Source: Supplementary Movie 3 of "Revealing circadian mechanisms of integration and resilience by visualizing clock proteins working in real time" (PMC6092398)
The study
The authors use high-speed atomic force microscopy (HS-AFM) to film single purified clock proteins from the cyanobacterium Synechococcus elongatus in buffer, and ask how KaiA and KaiC hexamers interact on short timescales.

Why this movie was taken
It belongs to a set comparing intact and truncated KaiC, immobilized in two orientations, with KaiA in solution. Here the protein is KaiC-ΔC, lacking its C-terminal tentacles, on bare mica, the surface used to present the N-terminal (CI) face upward. There are no cells and no fluorescent markers: the image is a tapping-mode scan of surface height in false colour, dark brown low and bright yellow to white high. The rounded particles are immobilized KaiC-ΔC hexamers. Single panel, opening with a title card that fades; 1.25 frames per second (0.8 s per image), clock in seconds at top left, running from 0 s to 12 s in the usable frames. Scale bar 15 nm. The file repeats many frames.

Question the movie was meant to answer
Does KaiA in solution interact with KaiC hexamers that lack the C-terminal tentacles when held in this orientation?

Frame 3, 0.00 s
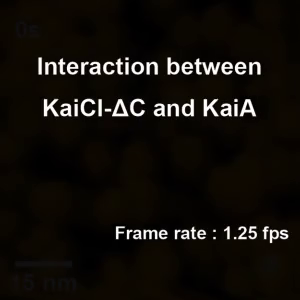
The system is the core of the cyanobacterial clock, reduced to two purified proteins. KaiC is a hexamer built as two stacked rings, CI (N-terminal) and CII (C-terminal), with flexible C-terminal tentacles extending from CII. From other work, dimeric KaiA captures these tentacles and drives CII autophosphorylation at S431 and T432. Later, KaiB docks on CI of phosphorylated KaiC and sequesters KaiA, allowing dephosphorylation; that cycle takes about a day, whereas single KaiA visits may last only seconds or less.

Here the hexamers lack the tentacles and are presented CI face up, which the title's "KaiCI-ΔC" probably denotes. With no KaiB listed to bridge KaiA to CI, the accessible face should offer KaiA no established docking site. The experiment asks whether any contact remains: a real visit should appear as a brief rise in height on one hexamer, while KaiA diffusing freely would mostly be too fast for 0.8 s scans.

At 0 s the hexamers already seem to be adsorbed on the mica, since rounded bodies roughly 10 nm across, about hexamer size, show faintly and crowded beneath the title card. The card hides the height information, so neither bound KaiA nor ring structure can be judged yet.

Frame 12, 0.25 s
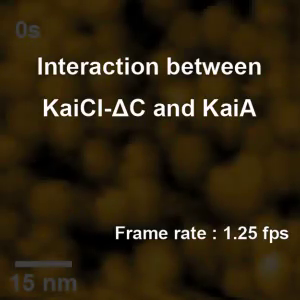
The KaiC-ΔC hexamers have not changed: this is still the 0 s scan, and the uniform brightening is the title card fading, not a gain in height. What emerges is the starting state, a crowded but incomplete layer of hexamers held on the mica, most about 9–11 nm across with gaps of lower surface between some of them. One broader body, about 14 nm, may be two hexamers packed too closely for the tip to separate.

Most hexamers look similar in height, as expected if few or none carry KaiA. One near the lower right corner bears a compact, taller spot about 5 nm wide. That could be a KaiA dimer caught resting on it, but a protruding or misfolded KaiC or another stuck protein would look the same. Whether the spot leaves, and whether others appear, in later scans will help separate a transient visit from a fixed feature.

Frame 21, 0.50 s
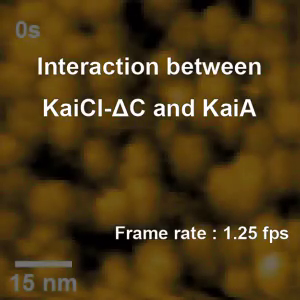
The KaiC-ΔC hexamers are still in their 0 s state: no hexamer moves, leaves or gains height relative to its neighbours, because this is the same scan seen through a thinner title card. No KaiA binding or release can be read from this interval.

The clearer view does refine the starting state. The compact taller spot sits within the outline of a hexamer-sized body, so it fits something resting on a KaiC, or one KaiC protruding, better than a particle lying on bare mica. The broad body has a notched outline, which favours two touching hexamers. A few particles end abruptly along a straight edge, as would happen if a loosely held hexamer shifted between scan lines, though tip tracking could do the same. No central pore is resolved, so the CI-up orientation rests on the choice of mica and is not shown here.

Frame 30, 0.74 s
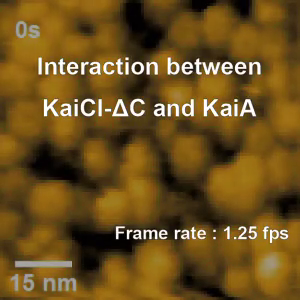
The KaiC-ΔC hexamers show no binding, release or movement here, because the clock still reads 0 s and the same scan is only clearing from under the title card. Every particle brightens together, so no hexamer has gained height.

The clearer baseline does show that most hexamers stand at similar heights, with the compact spot on the lower-right hexamer still the clear exception. A second hexamer, partly hidden by the lettering above the centre, has a weaker raised patch. It could be a briefly resting KaiA, but normal variation in how hexamers sit on mica would also explain it. Close by, a thin raised streak spans only a line or two of the scan, as a molecule touching down for milliseconds might leave, though tip noise is equally plausible. All three are only candidates: one scan cannot tell a visiting KaiA from a fixed bump, so the next scan is the first real test.

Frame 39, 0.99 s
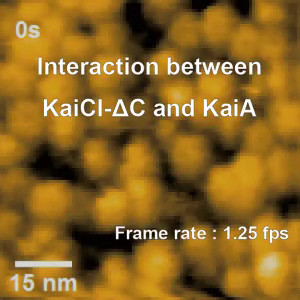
The KaiC-ΔC hexamers remain in their 0 s state. The clock has not advanced, and every particle and gap keeps its outline while the title card fades further, so this interval contains no KaiA arrival or departure.

With the card nearly gone, the baseline is easier to judge. Apart from the lower-right hexamer with its compact cap and the weaker raised patch near the lettering, hexamers differ only gently in height, and several have smooth, slightly higher centres. Such graded relief is what a blunt tip would record over a hexamer, or over one sitting slightly tilted on mica, so it is weak evidence for KaiA. At this instant, then, few if any hexamers carry an obvious extra mass. That fits the loss of the tentacles KaiA normally grips, but a single scan cannot exclude visits shorter than, or falling between, passes of the tip.

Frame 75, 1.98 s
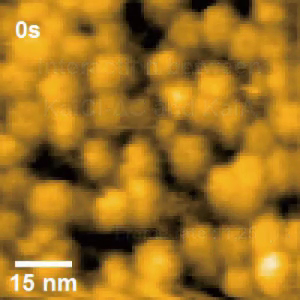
The KaiC-ΔC hexamers show no KaiA arrival, departure or movement here: the clock still reads 0 s, and this is the same scan with its lettering now almost gone. The layer that was hidden proves to be more of the same, hexamer-sized bodies packed side by side with broadly similar heights, so the lettering was not concealing a population of KaiA-capped hexamers.

The raised patch above the centre is now clear of the text and sits within one hexamer's outline, weaker than the cap on the lower-right hexamer. Both remain candidates only, since a KaiA dimer at rest and a tilted or protruding KaiC would look alike. Just below the patch lies a small body about 5 nm across, too small for a whole hexamer seen face-on. It could be KaiA stuck to mica, a dissociated KaiC subunit, or a hexamer partly missed by the tip. The next scan must test all three for persistence.

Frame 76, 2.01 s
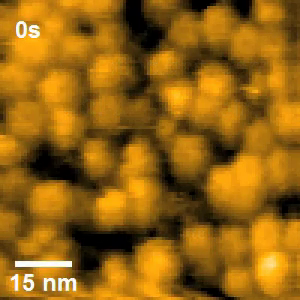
The KaiC-ΔC hexamers are still in their 0 s state: the clock has not advanced, outlines and gaps are unchanged, and only the last haze of the title card has lifted. The slight overall darkening is therefore not a loss of height, and no KaiA has come or gone.

This clean baseline narrows the candidates. The cap on the lower-right hexamer still stands clearly above everything else, whereas the patch above the centre now rises only modestly over neighbouring hexamers, which weakens the case for KaiA there. The broad body, about 13 by 16 nm, shows two high points under its notch, but they lie only about 5 nm apart, whereas neighbouring particles elsewhere are typically about 9 nm apart. Two hexamers lying flat side by side should not fit that closely, so this touching pair is probably tilted or partly overlapping.

Some gaps are not fully deep but hold low, finely streaked material, notably left of that pair. This could be KaiA or loose KaiC moving on the mica faster than the tip can trace, though tip noise in narrow gaps would look similar.

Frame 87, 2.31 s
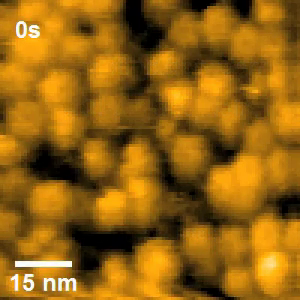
The KaiC-ΔC hexamers did nothing new here: the clock still reads 0 s, and every hexamer, gap and streak matches the previous frame, so this is the same 0.8 s scan held on screen. No time has passed for the proteins, so the cap still present on the lower-right hexamer does not show stable binding, and the absence of new raised spots does not show that KaiA stays away.

The repeat does give a sense of the noise, since heights on the paired hexamers and in the streaked gap beside them differ by no more than compression flicker. A real KaiA visit would have to exceed that, and also the ordinary height spread among hexamers. The lower-right cap is the only feature that clearly does so, and its identity still waits on the next scan.

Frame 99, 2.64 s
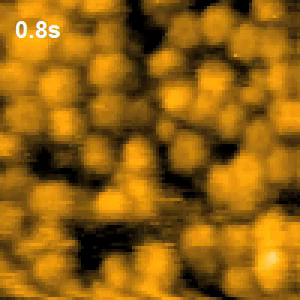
The KaiC-ΔC layer gets its first real test here, with the clock now at 0.8 s, and nearly every hexamer is where it was, so the proteins are firmly held on the mica. The lower-right cap persists on its hexamer, as does the weaker patch above the centre. Neither is a sub-second visit, and a fixed protrusion or stuck protein becomes more likely, though a longer KaiA stay remains possible. The 5 nm body also persists, which argues against a hexamer momentarily missed by the tip.

Mobile material shows mainly between hexamers. The streaked gap left of the touching pair has new line-wide streaks, faint low material appears in the gap at left, and the earlier thin streak at upper right is replaced by a small low body. KaiA or loose KaiC skimming the mica could do this, as could tip noise. Abrupt steps across the lower hexamers and isolated bright specks are too brief or line-bound to call binding. No hexamer clearly gains a new cap.

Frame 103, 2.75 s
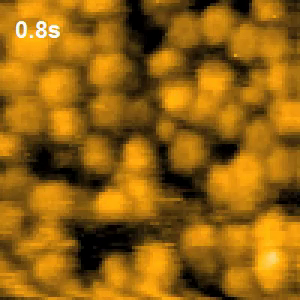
The KaiC-ΔC hexamers did nothing new over this interval: the clock still reads 0.8 s, and every hexamer, gap and streak matches the previous frame, so this is the same scan held on screen. The cap on the lower-right hexamer, the weaker patch above the centre and the 5 nm body have therefore each been seen in only two independent scans, and their presence here adds nothing to how long they last.

The held scan does show that the touching pair stands somewhat above several neighbours, but as broad, smooth relief over both lobes rather than a compact extra mass. Mutual support or tilt on the mica probably explains that better than a docked KaiA. The thin streak reaching into the gap beside the pair spans about one scan line, so whatever caused it lasted only milliseconds under the tip. The next new scan has to show whether any of these features changes.

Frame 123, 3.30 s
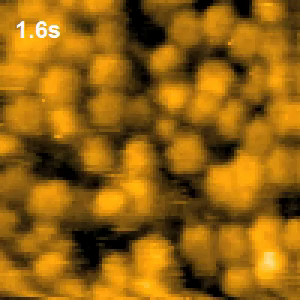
The KaiC-ΔC hexamers stay where they were in this third independent scan, at 1.6 s, and none clearly gains a cap on its exposed face. The lower-right cap has now been seen in three scans. It looks slightly taller and sharper, but on the same hexamer, so a fixed protrusion or stuck protein fits better than a brief KaiA visit, though a stay of a second or more is not excluded. The weaker patch above the centre and the 5 nm body also persist.

Two hexamers left of the cap, cut by a straight step at 0.8 s, now appear more complete, so that step was probably a momentary wobble or tip slip rather than KaiA leaving. The gaps remain the changeable part: the deep gap left of the touching pair has partly filled, while a new low spot has opened just below it. Loose KaiA or KaiC on mica could do this, as could tip noise. A small bright spot near the bottom edge is a new candidate, awaiting the next scan.

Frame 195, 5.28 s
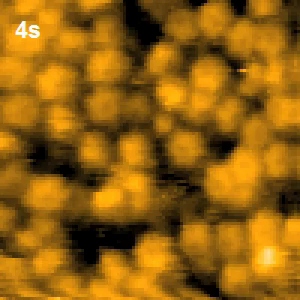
The KaiC-ΔC hexamers pass through three more scans, to 4.0 s, and none clearly gains or loses a cap on its exposed face. The layer has shifted together by about 1.5 nm since 0 s, so this is stage drift, not hexamers walking on mica. The lower-right cap has now stayed on its hexamer through six scans, as has the 5 nm body. A fixed protrusion or stuck protein is increasingly likely, although KaiA bound for over 4 s is not excluded.

The clearest local change is loss of material from a loosely lobed body left of the deep gap below the crowded cluster. Its right-hand lobe, as tall as before at 2.4 s, sinks by 3.2 s and stays low at 4.0 s, leaving one small lobe about 5 nm wide standing out. A partial KaiC losing a subunit, or loosely held KaiA or KaiC leaving, would explain this, as would the body settling flatter. In the opposite sense, the deep channel left of the weakly patched hexamer fills with low material by 4.0 s, perhaps protein adsorbing on mica.

In the crowded cluster left of centre, material has gathered in the notch by 2.4 s, and the upper hexamer is more separate at 3.2 and 4.0 s, so these hexamers are probably rocking or resettling. The small spot near the bottom edge has gone, so it was a brief contact or noise. So far, changes favour edges and gaps, not hexamer tops.

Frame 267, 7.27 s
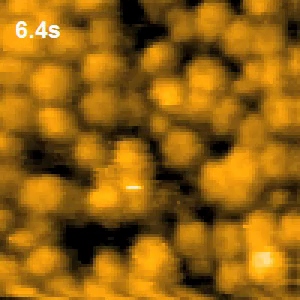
One hexamer in the crowded cluster left of centre now receives a very brief contact on its exposed face. At 6.4 s a streak about 4 nm wide and much taller than its neighbours crosses its top, but it occupies only one scan line, so the tip met it for milliseconds at most. A KaiA dimer touching and leaving, or being knocked off, is possible, but a tip glitch fits equally well; similar, lower streaks also cross gaps in other scans. In the companion movie of tentacled KaiC shown CII up with KaiA, bound bodies span about 9 nm and many scan lines, so this streak does not look like that binding.

The cluster itself also changed between 5.6 and 6.4 s. The gap under its upper hexamer partly filled and its left side took on a stepped edge, reversing the earlier separation, so a loosely held hexamer probably shifted or rocked.

A low body about 5 nm wide appears in the gap below and to the right of the touching pair, possibly KaiA or loose KaiC on mica. Both earlier lasting changes hold: the lobe left of the deep gap stays low, and the channel left of the weakly patched hexamer stays filled. The lower-right cap has lasted nine scans, slightly broader since 4.8 s but never leaving, which further favours a fixed feature over a quick visit.

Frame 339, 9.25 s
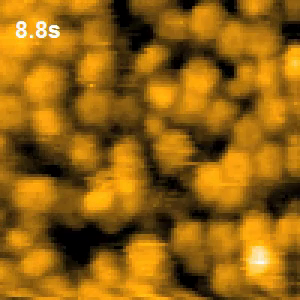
KaiC-ΔC hexamers keep giving only momentary contacts, with no lasting new cap established. The tall streak on the crowded cluster left of centre is gone by 7.2 s, confirming it was not stable binding. That scan instead shows a speck on the weakly patched hexamer above the centre. It is only 1 to 2 nm wide, small for a whole KaiA dimer, and absent by 8.0 s, while the older patch remains. The low body below and right of the pair has also gone by 7.2 s, so it was seen in a single scan, consistent with weak adsorption.

By 8.8 s the round hexamer beside the 5 nm body has a jagged edge, and a thin streak links it to the touching pair. The cluster is ragged in the same scan, so unstable tip tracking is likely, although KaiA or loose KaiC being swept through the gaps could contribute.

The lower-right cap persists through its twelfth scan and now looks taller, but a one-line bright band crosses it, so tip response explains that at least as well as a second contact. A hexamer at the upper-right edge also stands higher than at 8.0 s. Drift is bringing more of it into view and it lies at the border of the scan, so it is only a candidate.

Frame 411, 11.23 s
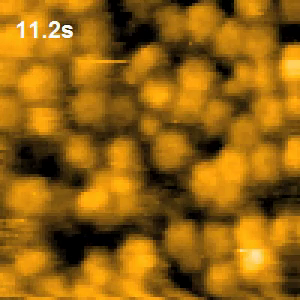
One KaiC-ΔC hexamer at the upper-right edge now gains height on its exposed face, making it the best candidate for newly bound KaiA. Its top, already somewhat raised at 8.8 and 9.6 s, becomes clearly taller by 10.4 s and stays so at 11.2 s, while nearby hexamers keep their height. Drift had almost stopped by then, so uncovering alone does not explain the gain. The raised part is about 5 nm tall in outline but cut by the border, where scan distortion is possible, and a tilting hexamer would look similar.

The other hexamers stay in place. The one beside the 5 nm body is round again by 9.6 s, and the crowded cluster is smooth, so neither lost protein; brief wobble or poor tip tracking explains the ragged outlines at 8.8 s.

Other contacts remain fleeting. At 9.6 s a very tall speck, about 1 nm wide, sits at the lower edge of a hexamer near the bottom and is gone at 10.4 s; it is too small for a KaiA dimer. One hexamer toward the upper left is crossed by line-wide streaks at 10.4 and 11.2 s, so it may be loosely held, or be met by KaiA for milliseconds; tip noise is also possible. The small lobe left of the deep gap breaks into streaks at 11.2 s, as a loosely held protein rocking under the tip might. The lower-right cap reaches its fifteenth scan, its extra height at 8.8 s having largely subsided.

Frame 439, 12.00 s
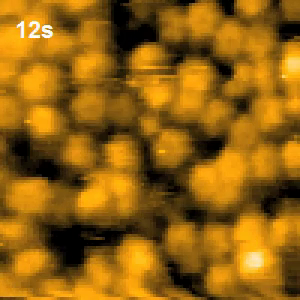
The KaiC-ΔC hexamers end the record still in place, and by 12 s none that is fully in view has gained a clear new cap. The raised top on the upper-right edge hexamer persists at the same height as at 10.4 s, so it has lasted three scans and remains the one unresolved candidate. The lobe left of the deep gap is compact again, so it was not displaced, and the streaked upper-left hexamer is likewise round. In the crowded cluster the upper hexamer is separate once more, so this cluster has been opening and closing rather than settling into a new arrangement.

Streaking has moved to the hexamer just above the weakly patched one. It changes from a slanted to a rounder outline, with line-wide streaks along its lower side, as a loosely held hexamer rocking under the tip might do. Brief KaiA contact is possible but not needed to explain it. A speck about 2 nm wide on the hexamer beside the 5 nm body is too small and brief to call binding.

The lower-right cap has lasted all sixteen scans. Overall, this movie shows no repeated KaiA docking and release of the kind seen in the companion movie of tentacled KaiC shown CII up, where bodies about 9 nm across come and go within a scan or two. That is consistent with tentacle loss and the CI-up presentation, but it cannot separate those causes or exclude millisecond visits.

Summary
KaiA normally reads and drives the clock by gripping the C-terminal tentacles of KaiC's CII ring and promoting autophosphorylation. KaiB-bound KaiC later sequesters KaiA [PMC8913699]. This minimal system removes the tentacles, lists no KaiB, and is meant to present the CI face, so known biology leaves KaiA little to hold.

In sixteen scans from 0 to 12 s, the KaiC-ΔC hexamers stayed bound to mica in a crowded layer, drifting together by about 5 nm. One tall cap about 5 nm wide stayed on the same hexamer throughout, as did a weaker patch on another and a separate body about 5 nm wide. A crowded cluster kept opening and closing. Two lasting changes lay beside hexamers: part of a lobed body left of the deep gap sank between 2.4 and 3.2 s, and low material filled a channel by 4.0 s. Possible contacts on tops were momentary: a tall one-line streak at 6.4 s, and specks 1 to 2 nm wide at 7.2, 9.6 and 12 s. A hexamer at the upper-right edge stood higher from 8.8 s and clearly so from 10.4 s, more than drift explains.

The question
The movie answers this largely in the negative. In the companion movie of tentacled KaiC shown CII up with KaiA, bodies about 9 nm across appear and vanish within a scan or two; a search for such changes found 21 in 16 scans there and none in the central field here. It also found none with tentacled KaiC shown CI up, or with KaiC-ΔC shown CII up. Together these suggest that frequent docking needs tentacles and an exposed CII face; this movie alone, lacking both, cannot separate the two. It cannot exclude millisecond visits, or KaiA already bound as the persistent cap. Averaged over scans, many hexamers here have flat tops, some with a faint central dip, nearer to the CI-up companion than to the domed CII-up ones. This supports CI-up orientation without proving it. KaiA itself is not identifiable, and a wide-field KaiA-free control is still needed.

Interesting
1. One hexamer carried a compact cap through all sixteen scans. It could be long-bound KaiA, a misfolded or protruding KaiC subunit, or a stuck contaminant. I am confident it persisted, but not what it is; it is narrower than the bound bodies in the companion movie, so a fixed feature seems likeliest. Scanning the same hexamer before adding KaiA and after washing it out would test this.

2. The upper-right hexamer gained height between 9.6 and 10.4 s and kept it to 12 s. It could be bound KaiA, a tilting hexamer or distortion at the scan border. Confidence is moderate that the height rose, low in the cause. Recentring the scan on such a hexamer and following it for a minute would separate these.

3. Lasting changes favoured edges, gaps and a partial body over hexamer tops. KaiA might settle on mica or touch hexamer sides, or loosely held KaiC might rock or lose subunits under the tip. I lean toward the second, with low confidence. Faster scans at lower force, with and without KaiA and at varied ATP, should separate them.

